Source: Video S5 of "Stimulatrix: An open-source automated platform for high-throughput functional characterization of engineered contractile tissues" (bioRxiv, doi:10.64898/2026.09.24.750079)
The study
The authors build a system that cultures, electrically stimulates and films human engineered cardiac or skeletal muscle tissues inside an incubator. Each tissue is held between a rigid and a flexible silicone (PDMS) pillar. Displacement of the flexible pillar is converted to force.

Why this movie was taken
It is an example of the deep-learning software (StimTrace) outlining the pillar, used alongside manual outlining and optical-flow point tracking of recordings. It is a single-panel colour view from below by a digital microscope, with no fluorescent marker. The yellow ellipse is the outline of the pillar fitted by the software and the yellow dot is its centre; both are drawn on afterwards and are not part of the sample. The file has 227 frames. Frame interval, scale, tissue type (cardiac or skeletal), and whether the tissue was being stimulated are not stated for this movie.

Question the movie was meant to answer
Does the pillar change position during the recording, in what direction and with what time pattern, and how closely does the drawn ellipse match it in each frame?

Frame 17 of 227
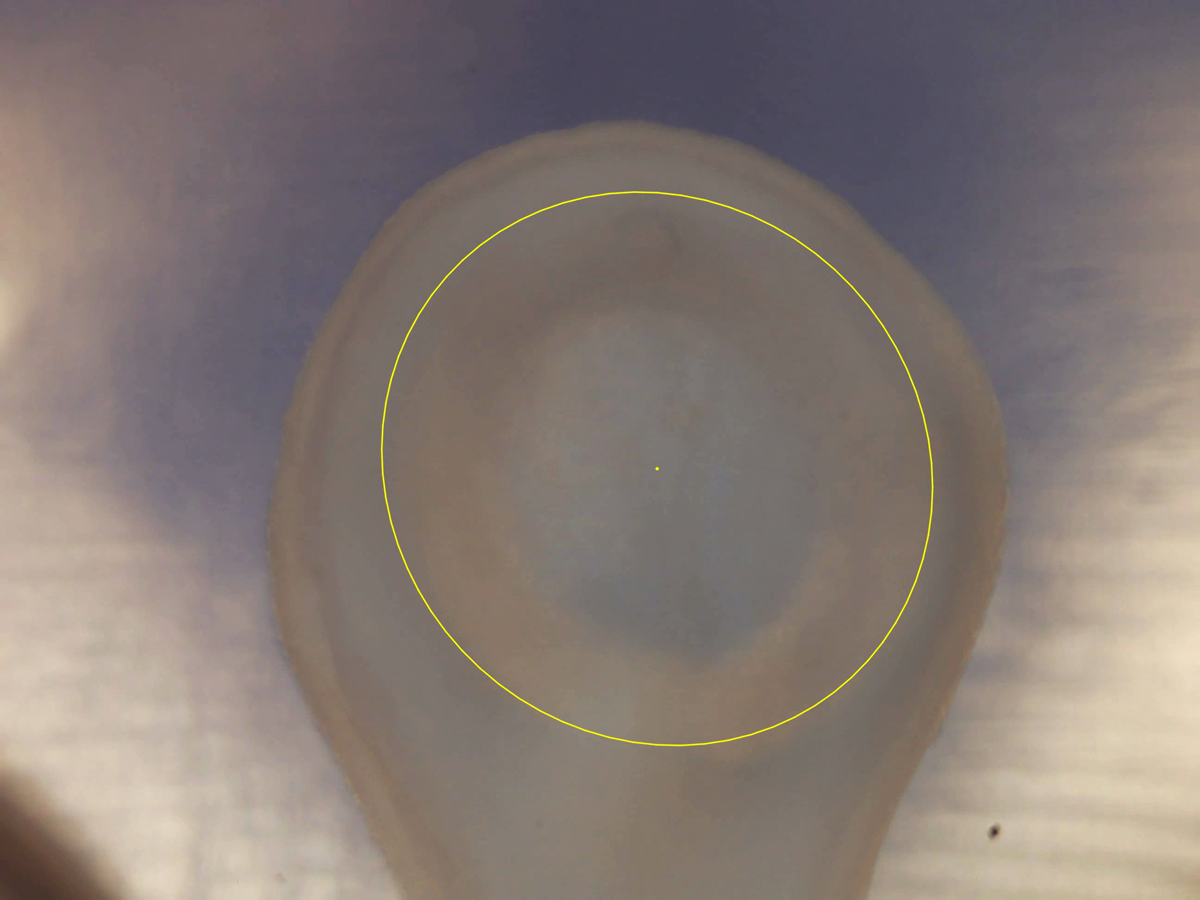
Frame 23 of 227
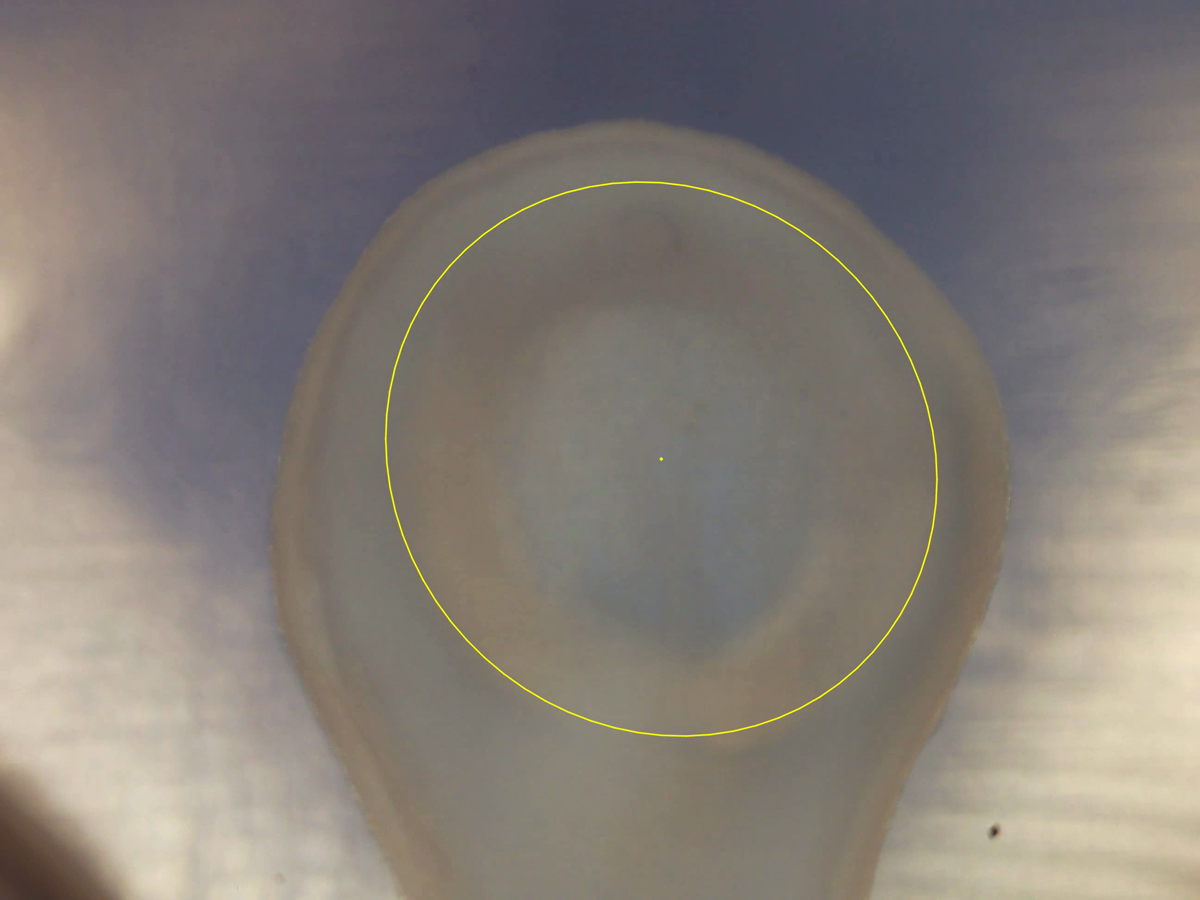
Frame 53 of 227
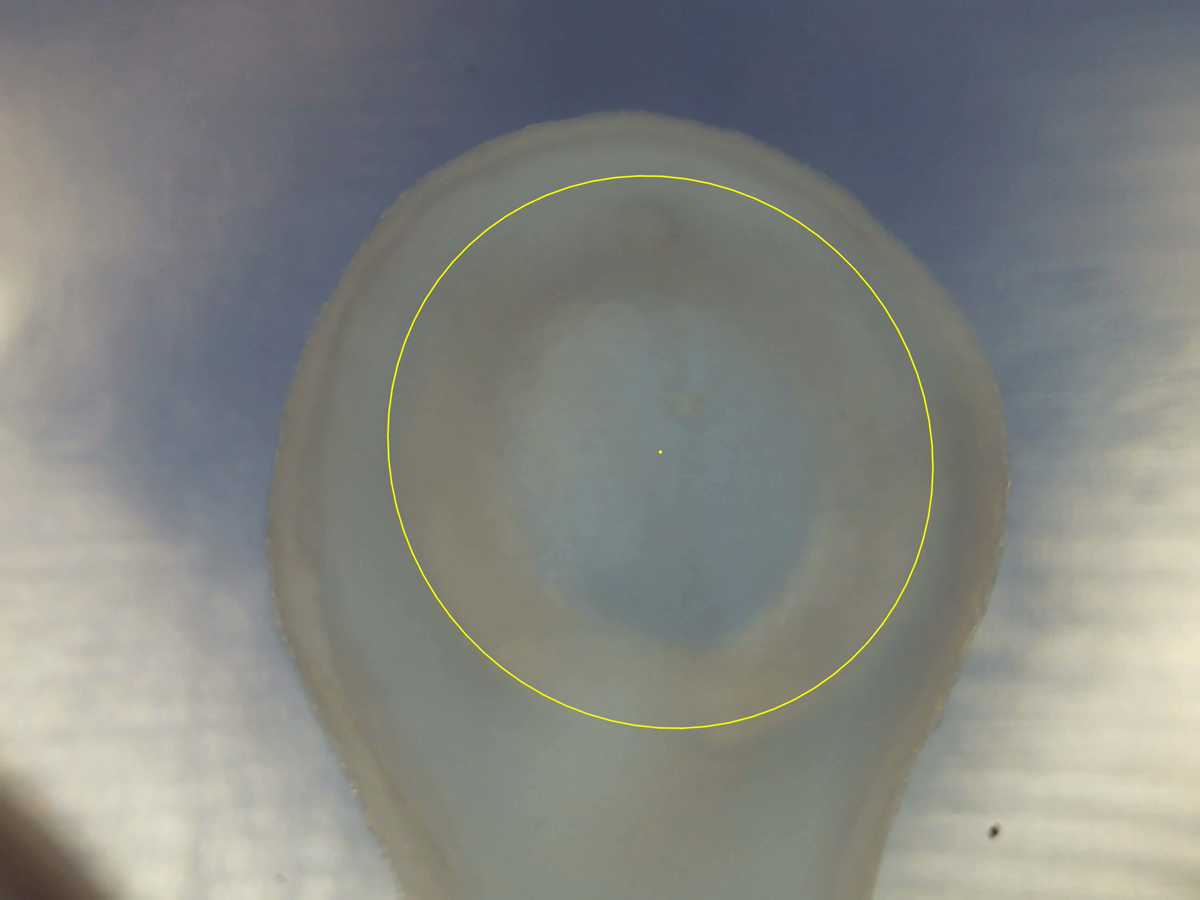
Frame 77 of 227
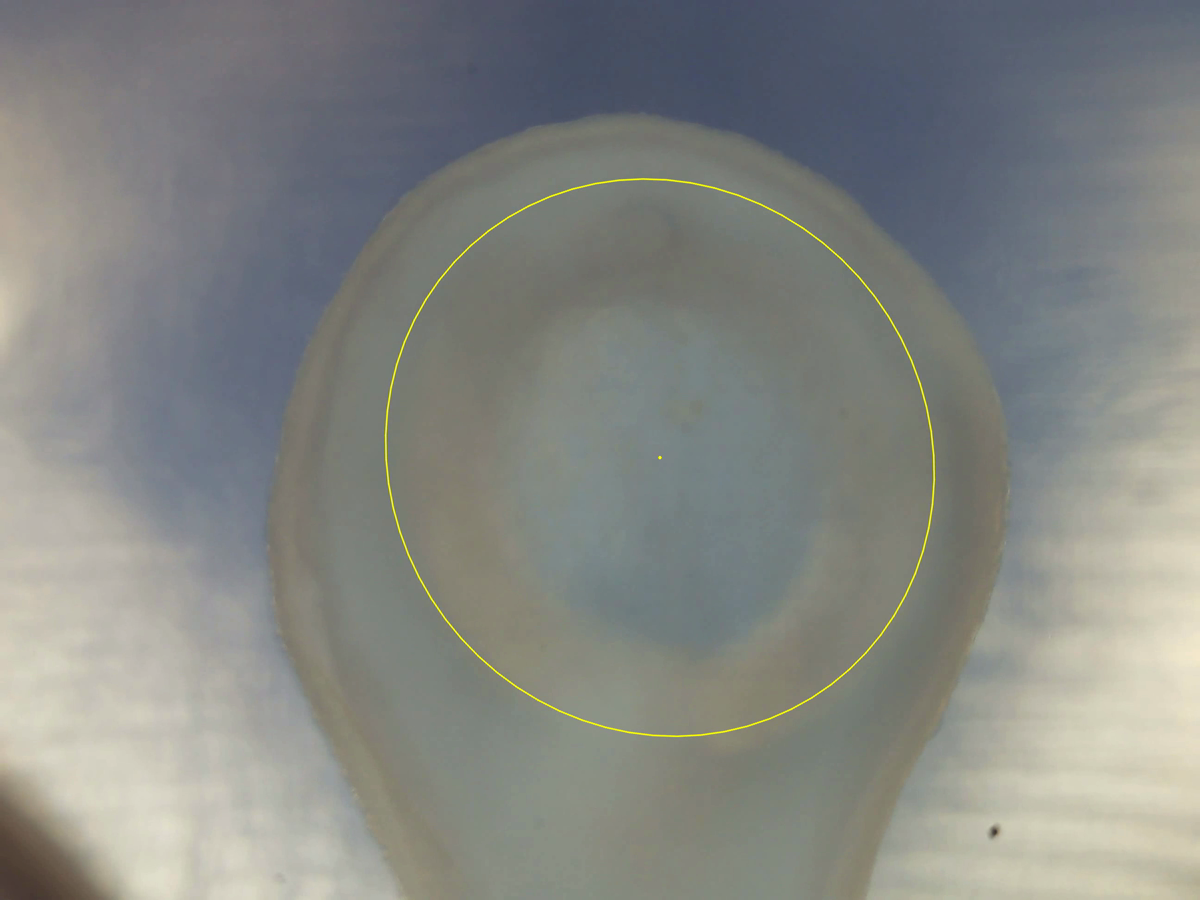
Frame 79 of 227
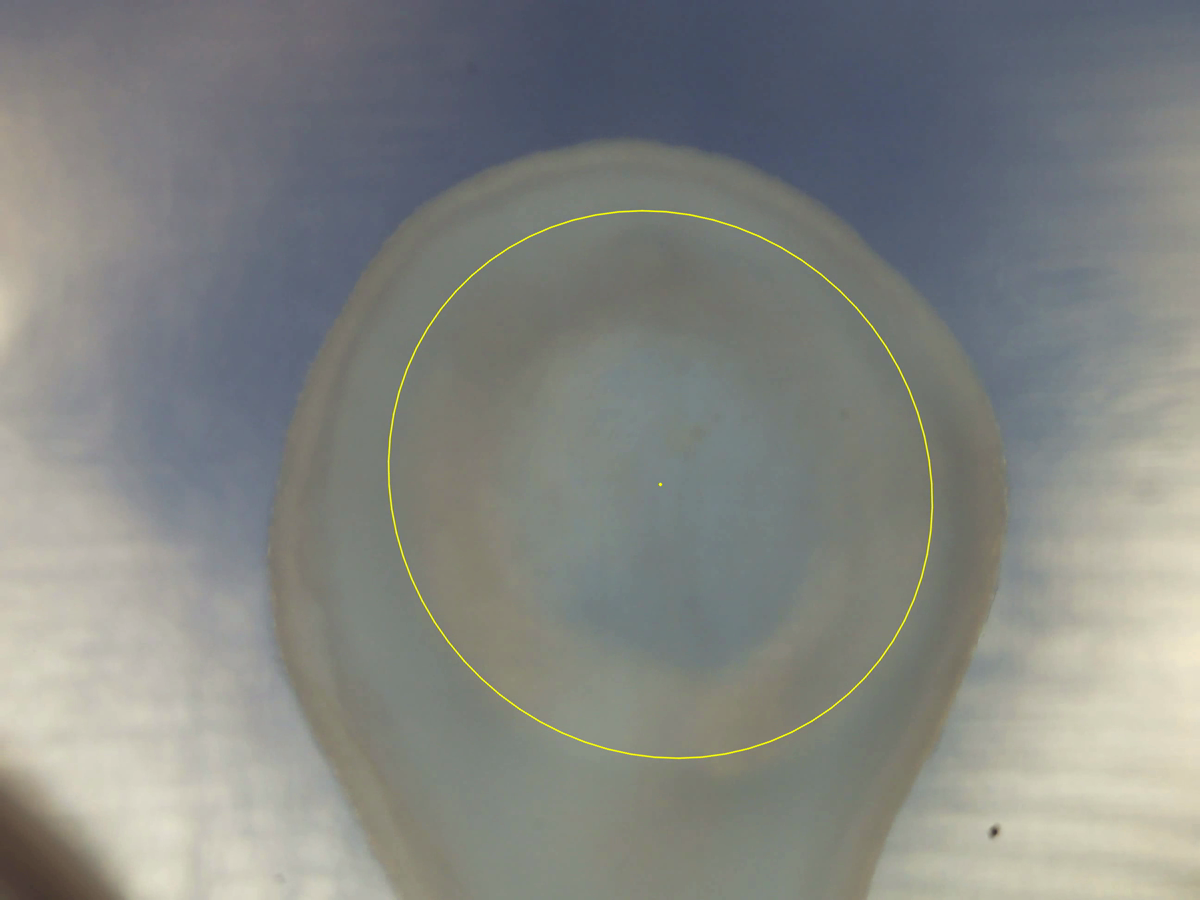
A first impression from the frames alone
A structure outside the tissue moves with every twitch and rests during both pauses. Frames: the kymograph through this structure darkens briefly at each of the eight complete twitches, begins to darken again at the end, and shows no comparable event in either long gap. Its edge advances while the pillar moves the other way along the band axis. Summary measurements put the advance at about 2–3% of the ellipse's width, with nearby background brightness nearly constant. Inference: sharing both strokes and pauses makes an independently beating neighbour unlikely. It could be a neighbour driven by the same stimulus, part of the mount, the far end of this tissue, or a moving shadow. If the nominally rigid end or its mount gives by this much, flexible-pillar displacement alone would miss part of the shortening, and a moving reference would bias the force.

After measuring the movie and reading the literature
A blurred edge beyond the tissue twitches too
In one recording, at all eight complete twitches of an engineered muscle, a blurred dark edge well outside the tissue shifts by about a third as much as the pillar; its position fits the rim of a hole in the silicone carrier, but whether this is an optical effect or a true movement was not tested.

What could not be tested comes first: no movie shows the rigid pillar, the disc rim in focus, or the same well with its liquid surface changed. The cause of this movement is therefore inferred.

The movement itself is real. A broad, blurred dark edge in the lower-left corner, outside the tissue, advances up and right at 8 of 8 complete twitches, starts again as the file ends, and shows no event in either long gap. It moves 13.0 px (SD 0.7) along its own normal while the pillar centre moves 38.4 px the other way along the tissue axis, a ratio of 0.34. It follows pillar position (correlation 0.97, lag about 0.4 frame), not velocity. Background level and registration are steady, and every sampled intensity contour shifts by about 10-12 px. This is one tissue in one recording.

What is it? The paper's view from below shows a large round feature with dark-brown flanks beside the tissue middle, and Figure S5 shows two side holes in the silicone disc that carries both pillars. Using the pillar as ruler, the edge lies near where that flank should be, though the distances were read by eye and the scale is borrowed from Figure 4. The far end of the tissue lies about 10 mm away along the axis, and each well holds one construct, so those two readings are very unlikely.

Why does it move? An optical effect at an out-of-focus liquid or silicone surface is my leading reading, at about even odds: most of the other background hardly moves, an LED ring lights the well from below, and a rough estimate gives disc bending of only micrometres against the roughly 55-60 micrometres implied. In a second recording the hole's arcs barely move.

Several measurements speak against certainty. The edge shifts unequally along its length, as a rotating object might. The background changes slightly with the twitch. In the second recording glints shift at contracted frames, but by small amounts that overlap those at rest, and broadly with the pillar rather than against it. So the reversed motion repeats in 0 of 1 other trackable recording; S4 and S7 are the same recording.

The paper names optical reflections only as a tracking nuisance, and Figure S6 plots pillar force alone. The nearest paper opened, PMC11304080, treats drift and out-of-plane motion, not this. A force bias is not established. I rate this a probable imaging artefact, with about a one-in-five chance of true carrier movement.

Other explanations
1) Real tilt, flexing or sliding of the carrier disc by about 55-60 um at this edge, about 22%. For: waveform, near-zero lag, unequal shift along the edge, weak whole-background change. Against: pillar pulls on the disc balance; a rough beam estimate with assumed size and stiffness gives only micrometres (inference, not measured); hole arcs nearly still in recording A (a different tissue). 2) Loose strand or debris tugged or moved by fluid, about 12%. Against: broad, nearly straight, returns each time, does not follow velocity. 3) Direct cast shadow of the tissue, about 5%. Against: blue halo by the tissue nearly static. 4) Far end of this tissue or rigid pillar, about 2%: pillars are about 10 mm apart along the axis, this edge is about 1.7 mm along and off-axis. 5) Neighbouring tissue, under 2%: one construct per well in Figs 2 and S5. 6) Exposure, jitter, compression or overlay, under 1%. Remainder: something not considered.

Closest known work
Nearest opened: PMC11304080 (MicroBundlePillarTrack; passages). Same: camera tracking of pillars in beating cardiac tissue, with drift attributed to noise and out-of-plane motion. Different: the passages describe no beat-locked structure outside the tissue. Left as new: only the description of such a structure in this one recording. PMC12683227 (tapered pillars; opened at passages): force error from tissue position on the pillar, not carrier motion or reflections. PMC13383150 (pillar rotation sensing; abstract only): limits of displacement-based force. Other searches gave nothing closer; absence in these searches is not proof of absence.

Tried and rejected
Brightness or camera cause: rejected by stable background level and registration. Blur alone: rejected because all sampled intensity contours shift. Flow following pillar velocity: correlation -0.13. S4 and S7 as replicates: same recording. Recording A as a clean replicate: rejected; sparse frames, slow drift, movement at rest frames, different direction; a left-background patch there also correlated in x (0.72, slope 0.026), so small common motion or compression contributes. Tissue phase-correlation failed near frames 102-103 and 147, so the drawn ellipse gave pillar position.

